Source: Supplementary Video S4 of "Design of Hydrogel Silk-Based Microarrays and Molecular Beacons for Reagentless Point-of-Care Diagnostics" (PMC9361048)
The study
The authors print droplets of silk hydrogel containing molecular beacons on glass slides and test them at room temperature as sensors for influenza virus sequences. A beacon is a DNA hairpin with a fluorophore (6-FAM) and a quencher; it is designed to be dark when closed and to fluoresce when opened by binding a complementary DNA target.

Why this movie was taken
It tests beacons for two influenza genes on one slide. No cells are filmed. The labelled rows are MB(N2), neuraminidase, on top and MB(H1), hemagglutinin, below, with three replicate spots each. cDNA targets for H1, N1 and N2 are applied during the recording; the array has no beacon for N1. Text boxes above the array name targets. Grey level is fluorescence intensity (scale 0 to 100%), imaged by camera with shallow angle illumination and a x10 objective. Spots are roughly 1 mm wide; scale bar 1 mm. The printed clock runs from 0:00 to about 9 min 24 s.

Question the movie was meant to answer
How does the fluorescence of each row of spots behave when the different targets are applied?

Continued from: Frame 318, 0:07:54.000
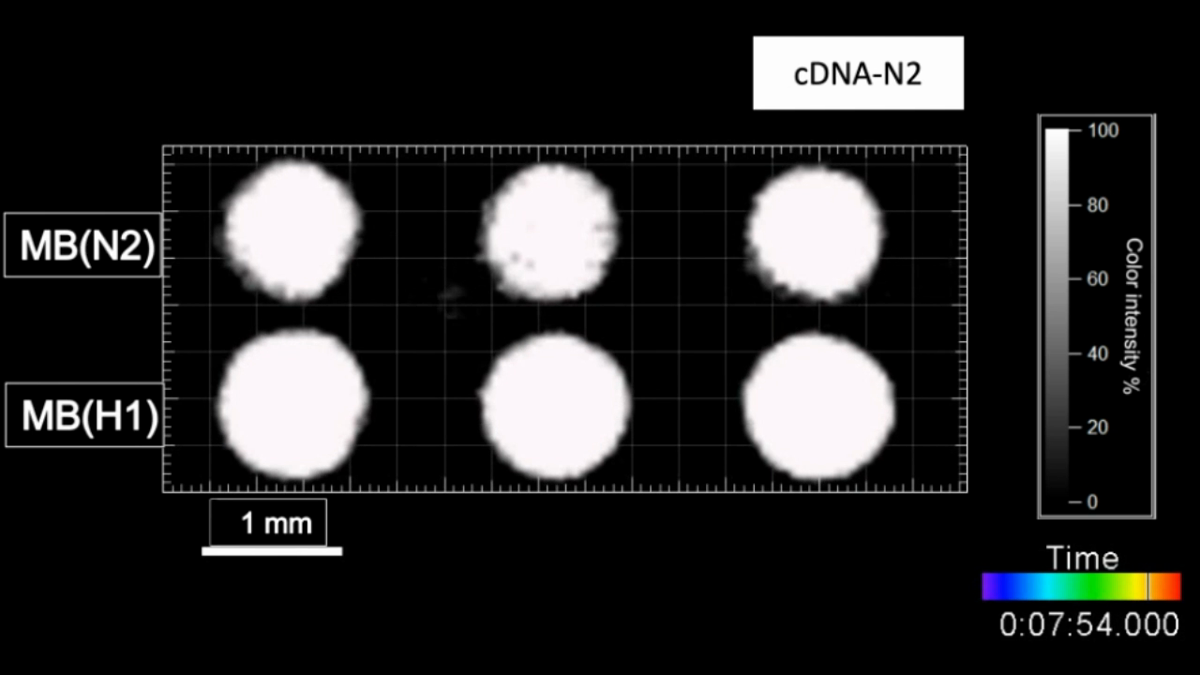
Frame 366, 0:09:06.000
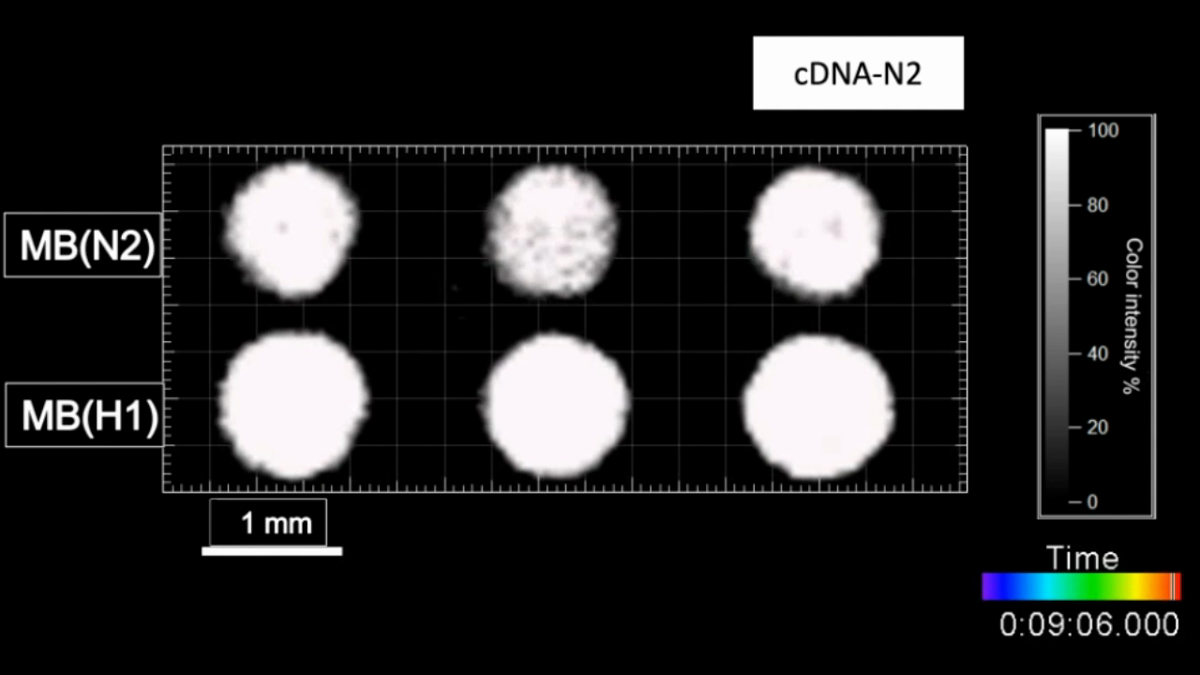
The N2 gels are slowly losing fluorescence while most of their beacons stay open. The middle gel, the weakest responder, drifts furthest: its few dim specks increase from about 8:00 and cover roughly half of it by 8:54 to 9:06, where the decline levels off. The first gel gains scattered specks from about 8:24 and the third only a few. Individual specks flicker from moment to moment, but dimming is broadly strongest where that middle gel had filled last, so they probably mark its least fluorescent parts slipping just under the ceiling.

The H1 gels stay saturated inside, yet their lit margins also recede by about 2 to 5% over this interval. A decline shared by both beacon types fits falling illumination or background, or photobleaching of 6-FAM, better than hairpins reclosing; fully matched duplexes usually dissociate very slowly at room temperature. Photobleaching is not the clear favourite, because gels in the study's separate leakage recording showed no progressive loss over 25 min at a similar image interval, though its exposure may differ. Loss of beacons or target from the gel remains possible. No halo grows around the spots and the haze between rows has almost gone, but a faint halo could lie below the display floor.

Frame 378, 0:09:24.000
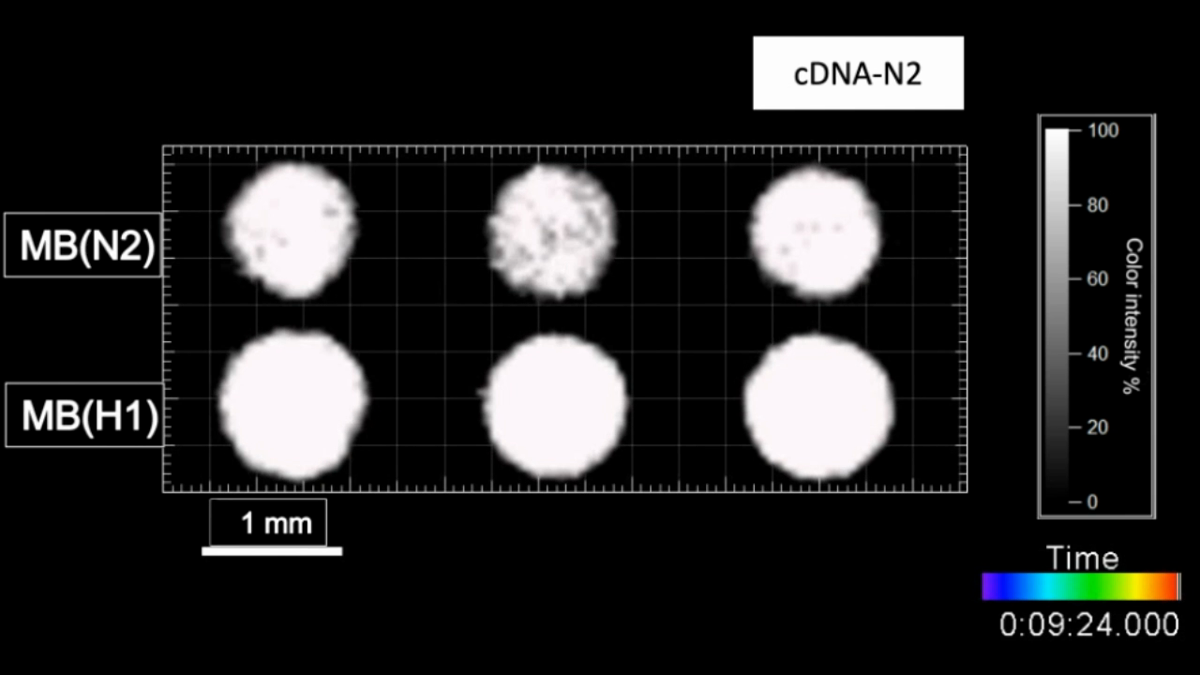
Both beacon populations end the recording largely open, with no change over these last 18 s that exceeds the flicker. The middle N2 gel stays mottled just below the ceiling, with specks that partly rearrange every few seconds, as do the sparser ones in the outer N2 gels. The loss of N2 fluorescence has therefore nearly stopped. Having been shared with the H1 margins, it still fits drifting illumination or background, or slight photobleaching, better than widespread closing of hairpins. The H1 gels remain saturated about eight minutes after they began to open, so most of their beacons probably remain paired and held in the silk.

Across the movie, each row lit up when its own target was named, and the N2 beacons showed no population-wide opening with H1 and N1 but opened with N2. Selectivity is thus shown in one direction only: the H1 beacons were already saturated when N1 and N2 were named, so any cross-reaction there would be hidden. The small step in H1 margins when N2 was named is also unexplained. N1 delivery remains unconfirmed, and slight opening below the display floor cannot be excluded.

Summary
Each silk hydrogel holds many DNA hairpins whose stem keeps 6-FAM beside a quencher. A matching strand pairs with the loop, forces the stem apart and restores fluorescence. At 0:00 both beacon populations were below visible signal. With cDNA-H1 named at 1:00, the H1 beacons began opening by 1:06 and reached the display ceiling in all three gels by 2:30, while the N2 beacons stayed dark. With cDNA-N1 named, from 2:36 to 5:06, the N2 gels showed only weak specks, which fluctuated together with the H1 margins and so probably reflect light or background. With cDNA-N2 named, they were still essentially dark at 5:12, responded by 5:18, neared the ceiling by 6:42 and filled almost uniformly by 7:00 to 7:18. Signal rose across each gel without a front from the rim, so target probably entered through the exposed surface. All gels then lost a little signal: the N2 gels dimmed slightly and the H1 margins drew back. The H1 interiors stayed saturated to 9:24, so most H1 beacons probably remained paired and held in the silk.

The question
Partly answered. Each row brightened when its matching target was named: H1 from 1:06 to 2:30, N2 from 5:18 to 7:12. The N2 row showed no population-wide opening with H1 (2:30) or N1 (5:06), and its later response proves that its beacons worked. N2 selectivity against H1 is therefore clear at this display setting. Selectivity against N1 is likely, but no N1 beacon confirms that N1 reached the gels. H1 selectivity is untested, because those gels were already saturated when N1 and N2 were named. The display clips both ends: its floor hides slight opening, and its ceiling hides true plateaus, so the movie does not give final intensities or full binding kinetics.

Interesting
First, the N2 gels filled more slowly than H1, about 72 to 78 s against 48 to 66 s in the outer replicates. N2 may have a slower-opening stem, lower loading, less target, or N1 strands occupying loops without opening them. The rows also seem to be displayed as separate strips, perhaps with different settings, so confidence in the cause is low. Reversing the target order, omitting N1 and measuring unsaturated curves on one scale would test this.

Second, the middle replicate lagged in both rows. A positional cause, such as uneven delivery or illumination, is moderately likely; in a companion array the response also varied with column, the first being brightest in every row. Randomized spot positions and a constant reference dye would separate these.

Third, signal shifted in both rows at once. The H1 margins widened by 3 to 6% in one step at 5:18, as N2 was named, then held. Between 7:18 and 7:30 the margins of all six gels drew back and the haze between rows faded; a slow shared decline followed. A change in illumination, liquid or background is likely. Extra H1 opening at 5:18, and beacon loss or photobleaching later, remain possible. An always-fluorescent DNA in silk, a buffer-only addition, intermittent illumination and sampling of the surrounding liquid would distinguish them.

